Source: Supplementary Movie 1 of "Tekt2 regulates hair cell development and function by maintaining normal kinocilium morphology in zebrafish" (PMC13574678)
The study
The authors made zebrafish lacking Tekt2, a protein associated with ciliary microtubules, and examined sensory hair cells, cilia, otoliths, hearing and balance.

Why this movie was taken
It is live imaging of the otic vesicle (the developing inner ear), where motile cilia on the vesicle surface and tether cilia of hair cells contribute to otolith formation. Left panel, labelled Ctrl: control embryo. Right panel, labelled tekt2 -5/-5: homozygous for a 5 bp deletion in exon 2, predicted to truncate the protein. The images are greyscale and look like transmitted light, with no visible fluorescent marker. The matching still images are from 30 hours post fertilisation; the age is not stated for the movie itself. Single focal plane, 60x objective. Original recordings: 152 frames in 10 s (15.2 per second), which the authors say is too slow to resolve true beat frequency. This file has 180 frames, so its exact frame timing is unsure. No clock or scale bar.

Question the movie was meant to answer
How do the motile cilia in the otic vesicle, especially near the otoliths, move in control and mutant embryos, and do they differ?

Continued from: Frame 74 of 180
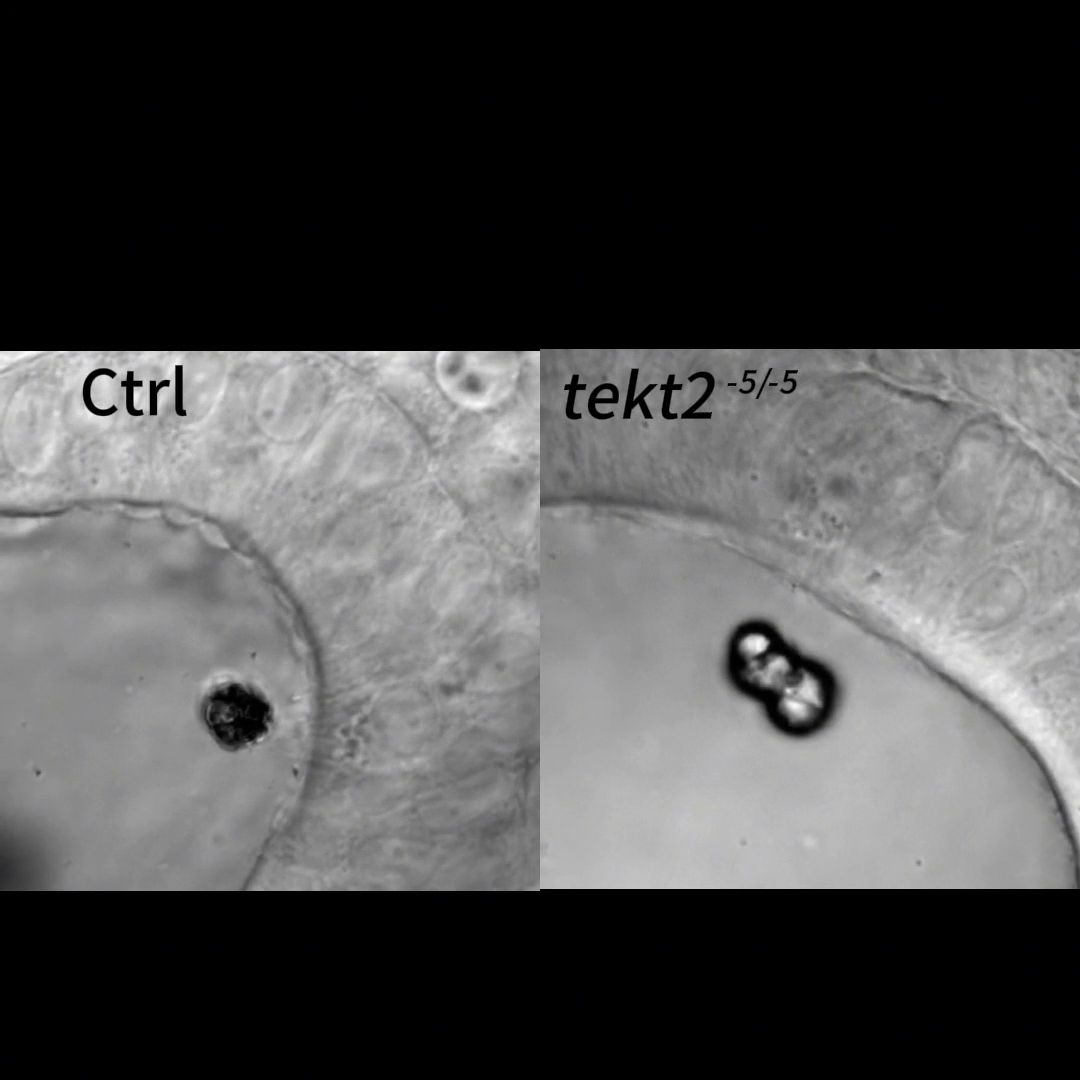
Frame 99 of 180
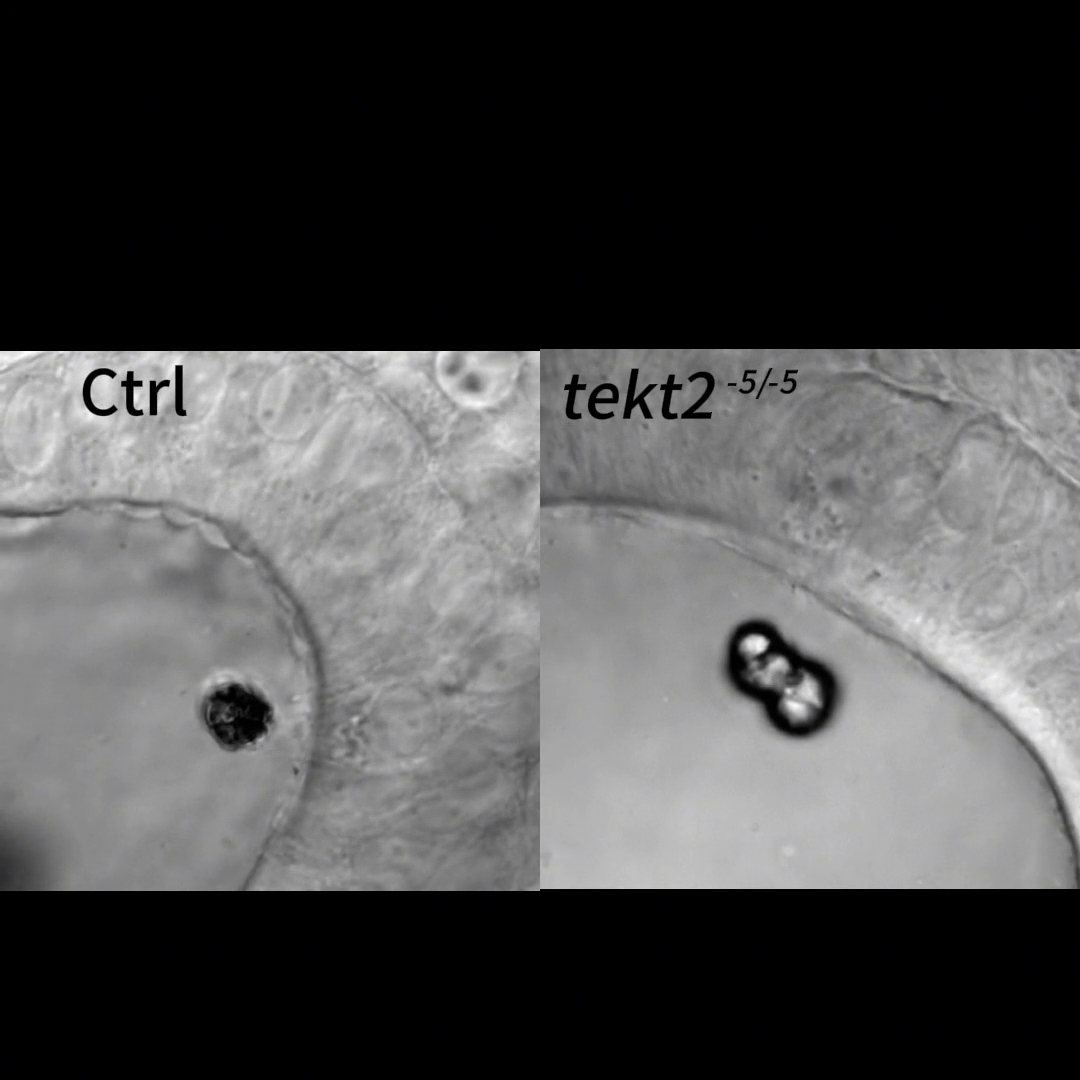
The control cilium, as the line probably is, shows most clearly here. It lies across the gap between the otolith's underside and the epithelium at frames 79, 85, 90–92 and 96, and is absent between. From 79 to 80 and from 90 to 91 it again shifts toward the otolith. The edge of the otolith facing the gap flickers slightly while the body stays put, so if the cilium does push fluid there, it does not rock the stone.

On the mutant wall, the small projection beside the larger lobe is visible at frames 83 and 93–95 and then blends into the surface again. Movement of a short cilium is the likeliest reading, though its size is near the resolution limit.

Particles keep changing depth. Below the mutant mass, one dark particle goes out of focus and another fades, while a faint bright one nearer the wall shifts and disappears. In the control, the free particle above the otolith has faded, but the dark speck beside the epithelium remains and is probably attached. Diffusion explains these changes, so the particles add little about beating.

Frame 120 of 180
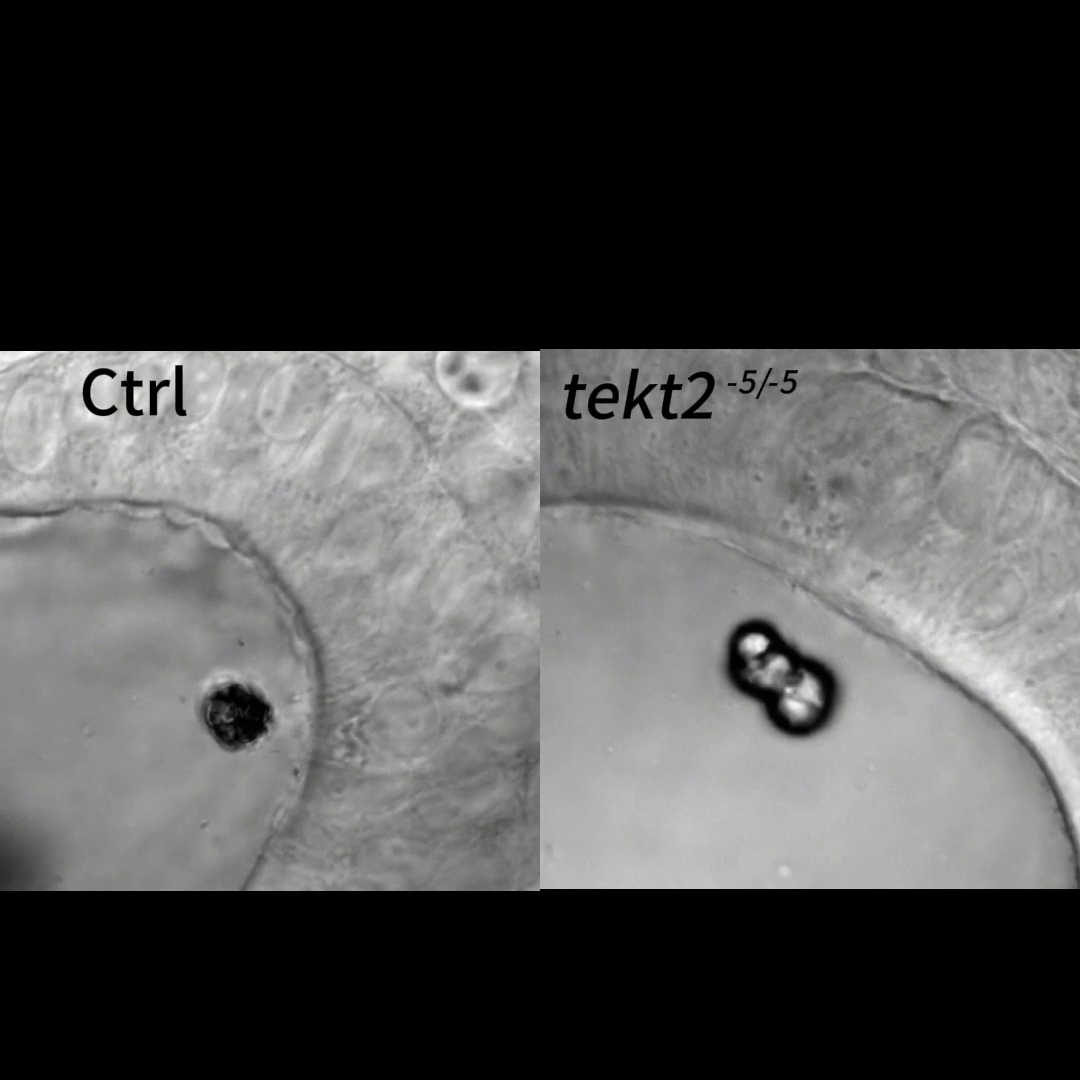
Probable ciliary movement continues beside the control otolith. The line is fainter in this interval, at frames 103, 108–109 and 114–115, but distinct at 120, always in the same gap by the otolith's underside. Its regular return supports a beating cilium at the very site where an otolith is held.

The mutant gives its clearest hint of movement so far. The short projection beside the larger lobe points into the lumen at frame 118 and leans along the wall at 119. A change of angle in one frame fits a motile cilium that has survived the loss of Tekt2, although its full length and stroke are not resolved.

In the control, a dark particle is again in focus just above the otolith and wanders there for about a dozen frames without being carried away. Any current reaching that side must be weak, so if the cilium stirs the fluid, it does so over a short range. In the mutant, a faint bright particle below the mass shifts slightly, as diffusion would allow. Neither otolith rocks.

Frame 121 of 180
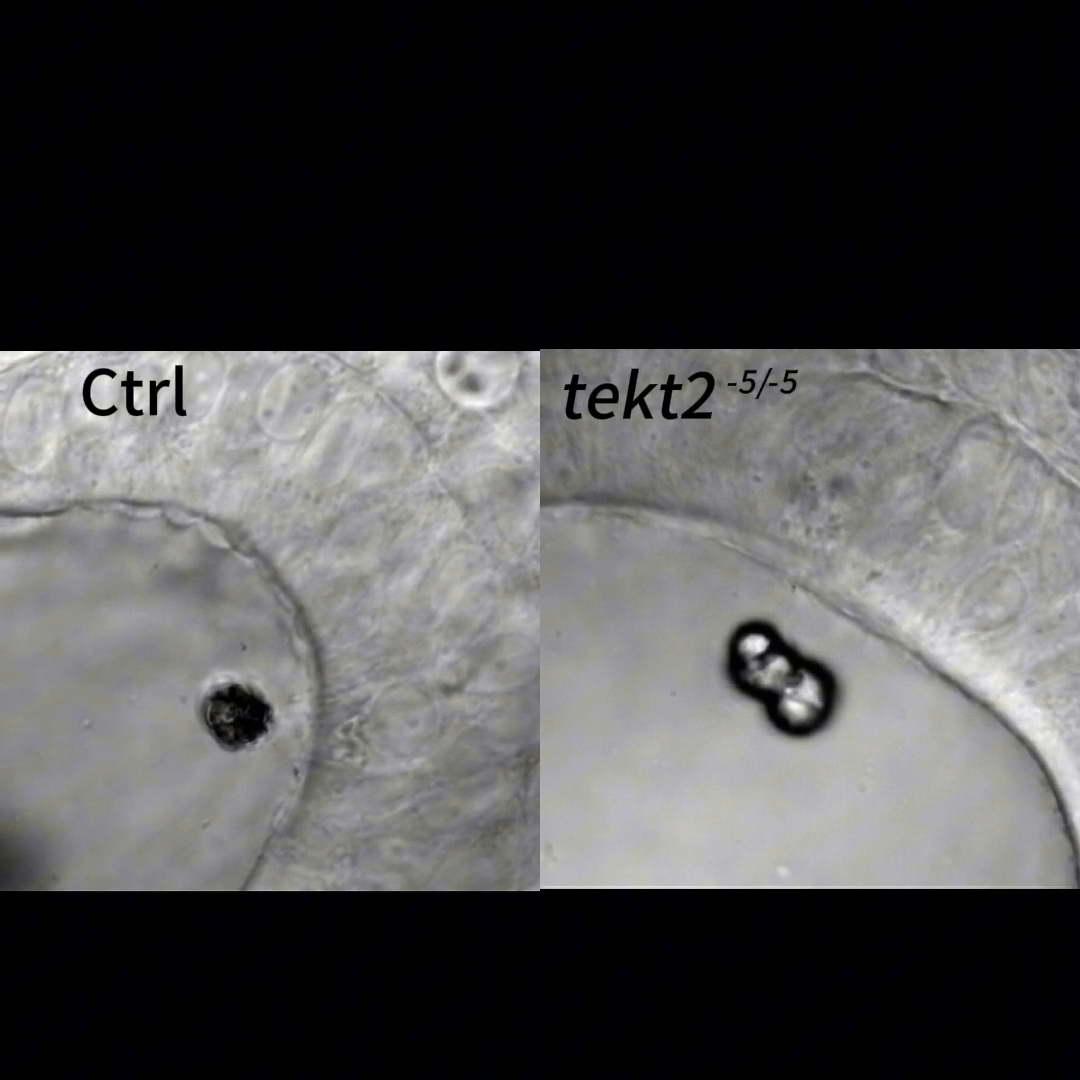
The probable control cilium changes position within this single step. In frame 120 its line lies across the gap beside the otolith's underside; in frame 121 only a short dark piece remains, closer to the otolith. That is the same direction of shift seen in earlier appearances, so a fast sweep probably lies behind it. The whole image is also refreshed here by compression, so this one step carries less weight than the repeated ones.

The mutant's small wall projection is not distinct in either frame, which says nothing about whether it is moving.

Both otolith masses keep their position and orientation. In the control, the dark particle just above the otolith sits slightly closer to it and toward the epithelium, a step that fits Brownian jostling. In the mutant, the faint bright particle below the two-lobed mass stays almost in place while losing contrast, and the refresh means this need not be a change of depth.

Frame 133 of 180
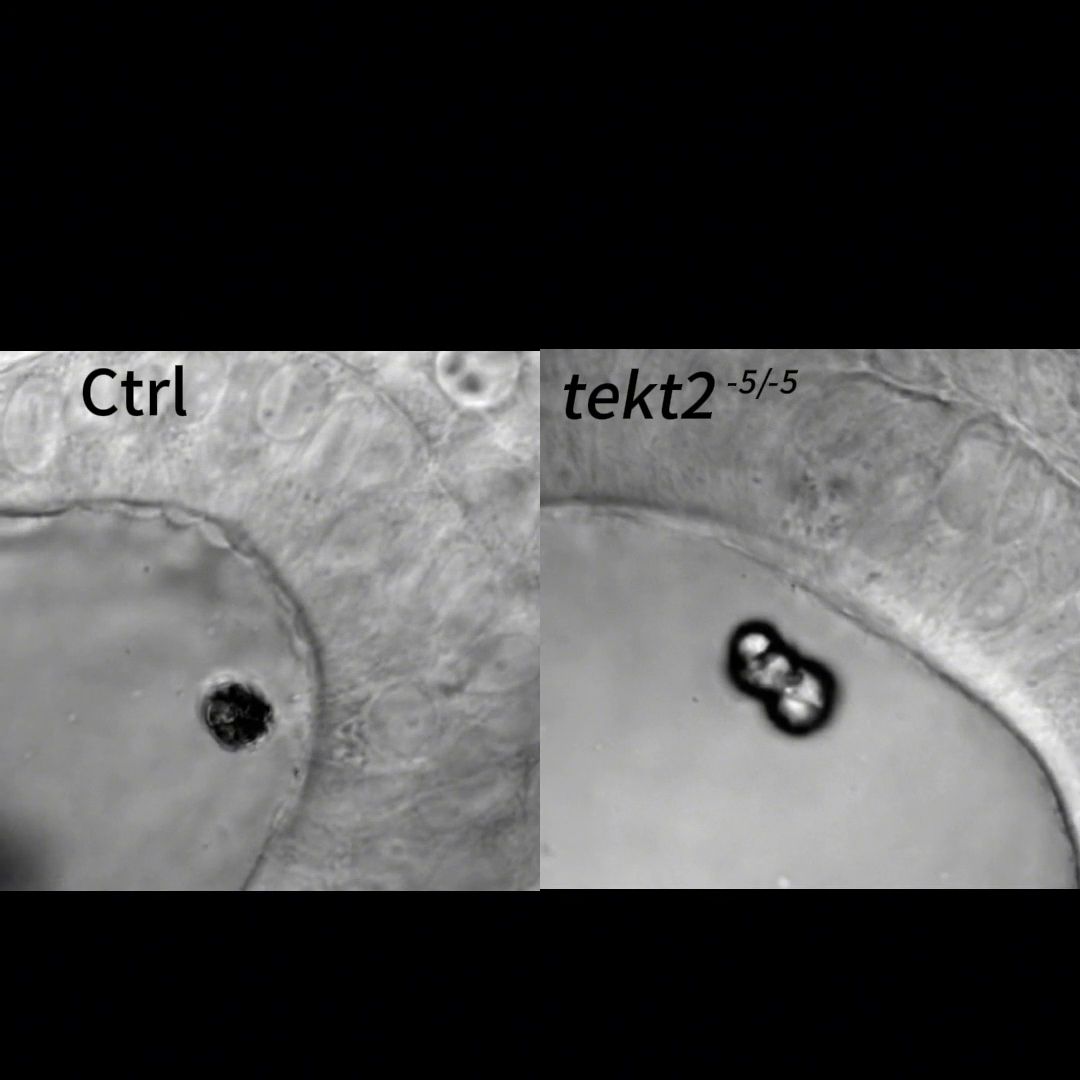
The line beside the control otolith returns at frames 126 and 128, the second time nearer the otolith, so the probable cilium there is still sweeping the gap below the stone. The otolith and the attached-looking speck by the epithelium do not move with it.

On the mutant wall, the short projection beside the larger lobe is visible at frames 131 and 133. It appears and fades while the surface on either side stays steady, as expected if it is a small moving structure rather than a change in the whole wall. It remains too small to follow through a stroke.

The dark particle just above the control otolith is no longer distinct, so it was probably never firmly held. Diffusion or weak flow could have carried it out of focus. In the mutant, a small dark particle comes into view between the upper lobe and the wall around frame 130 and stays in that area, while another appears briefly in the fluid below the mass. Loose particles thus remain mobile in both ears without a visible common current.

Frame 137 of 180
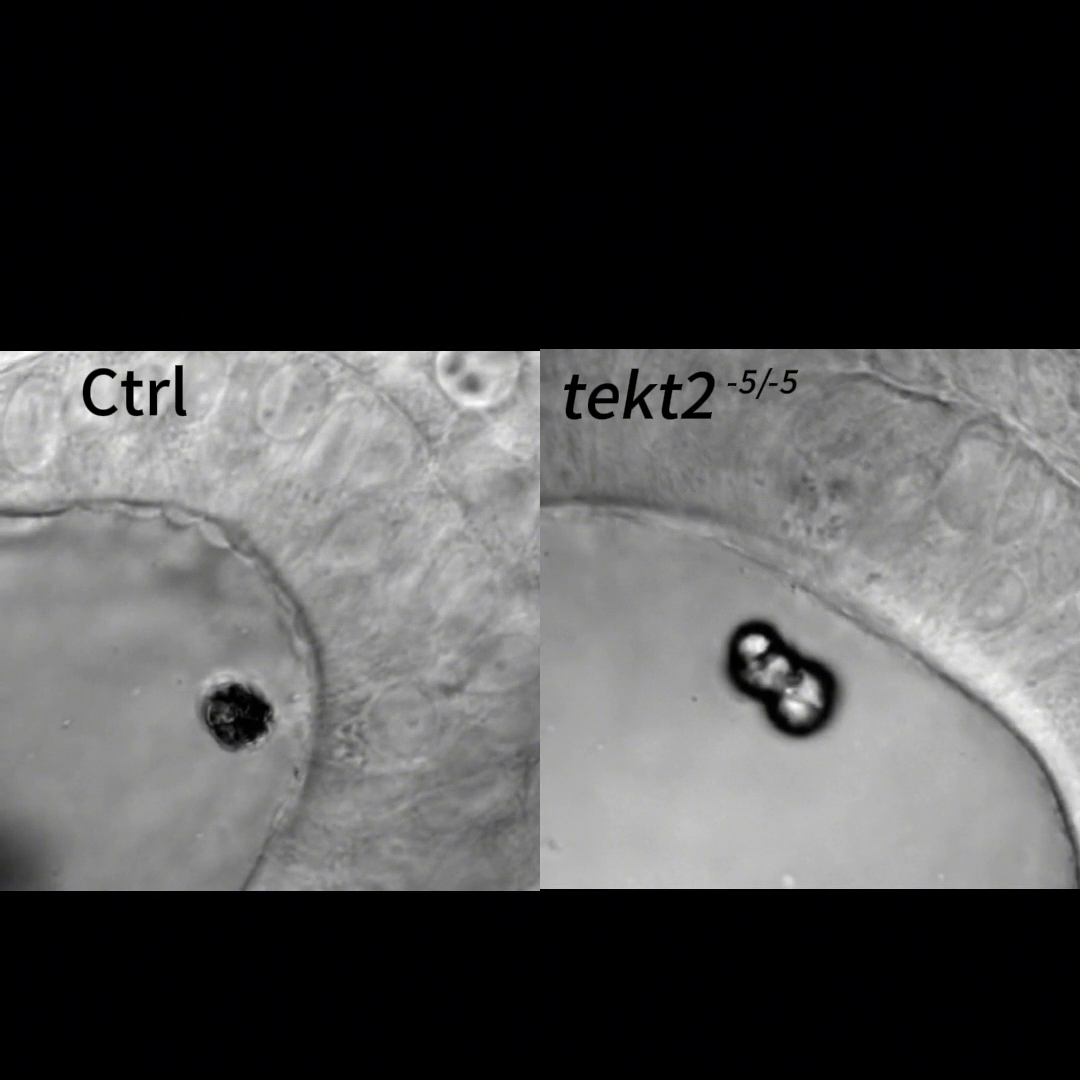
The probable control cilium sweeps again: its line is distinct in the gap by the otolith's underside at frame 134, lies closer to the otolith at 135 and is gone by 136. The short visible phase followed by absence is what sparse sampling of a fast beat would give. The otolith does not rock with it.

On the mutant wall, the projection seen at the start of the interval is no longer distinct by 134–135. The dark particle between the upper lobe and the wall remains in view and makes only small, unaligned steps. It therefore shows no strong current at that spot, which lies some way along the wall from the projection, but it cannot show that any cilium is immotile.

In the control, a bright particle across the lumen shifts slightly away from the otolith, a step that fits Brownian jostling. A moving structure in the control and a possible one in the mutant can thus sit in fluid that is not visibly streaming.

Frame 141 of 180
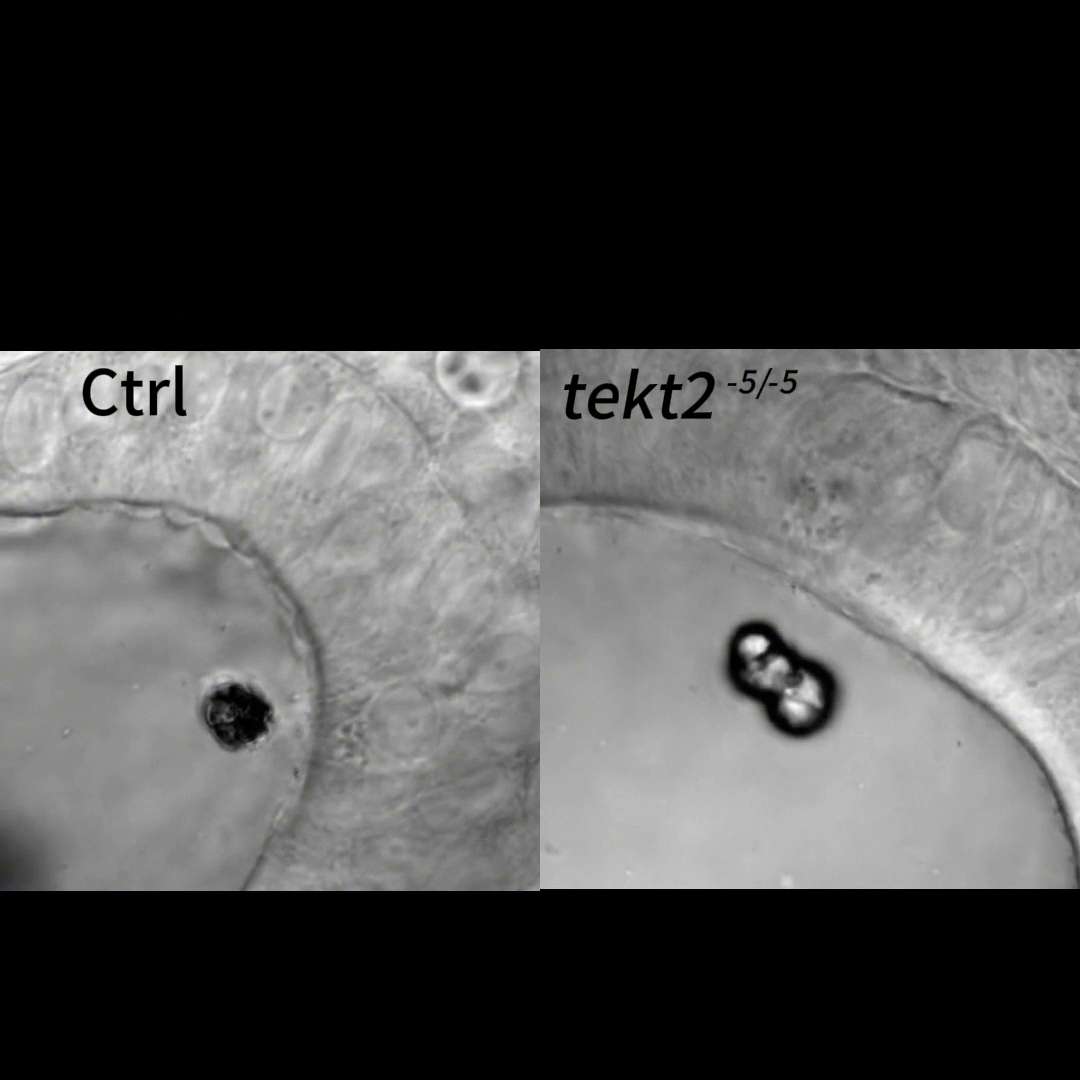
The probable control cilium is caught once more, as a faint line at frame 140 and a trace nearer the otolith at 141. This comes about six frames after its previous appearance and so continues the aliased rhythm. The mutant's wall projection is faintly visible at frame 138 and not clear afterward.

Particles wander in the mutant fluid, including close to the epithelium. Between the larger lobe and the wall, a faint dark particle shifts a short way along the wall and then holds nearly the same place while sharpening, probably by diffusing into focus. The one between the upper lobe and the wall is still present and moves slightly nearer the wall. With no shared direction, they fit independent Brownian motion better than a current, though weak ciliary stirring is not excluded.

In the control, a bright particle across the lumen makes a similarly small step. Neither otolith rocks. Cilia probably move in the control ear and perhaps in the mutant, but their true beat cannot be compared at this sampling rate.

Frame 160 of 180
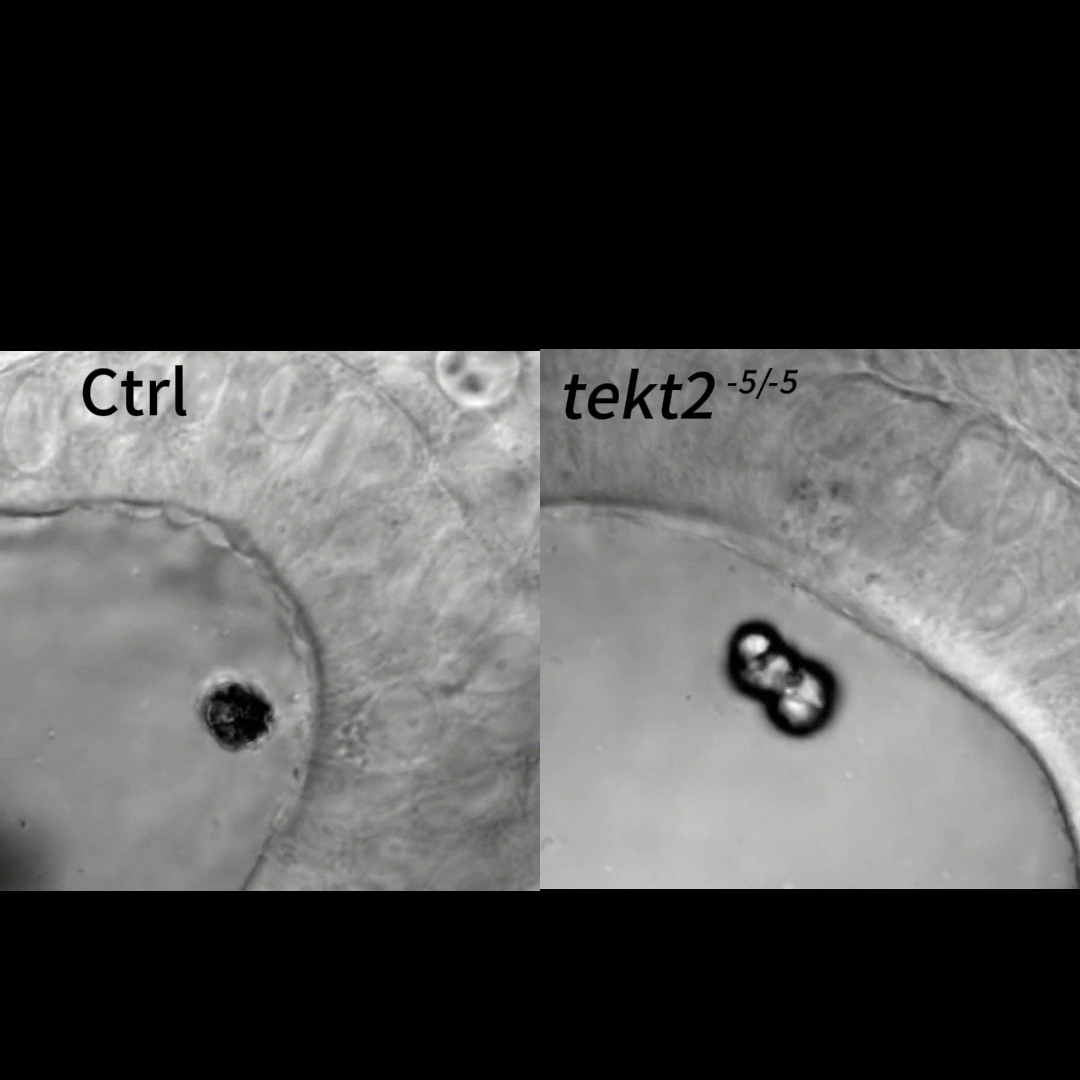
The control cilium's probable sweep persists but is less distinct: the line beside the otolith's underside is faint at frames 146–147 and 153–154, and hardly visible near 159. It may have tilted partly out of the thin focal plane, since no particle or change in the otolith explains the fading. In the mutant, the short wall projection beside the larger lobe is seen again around frames 150–151.

The mutant's fluid still lets particles wander near the epithelium without carrying them along. The dark particle between the larger lobe and the wall leaves focus within several frames, so its earlier pause did not mean firm attachment. The one between the upper lobe and the wall stays in view throughout, moving to and fro over a small area. A current strong enough to clear that space would have removed it.

In the control, a speck across the lumen lies slightly farther from the otolith, and the speck beside the epithelium persists, as expected if it is attached. Both otolith masses keep their position and orientation.

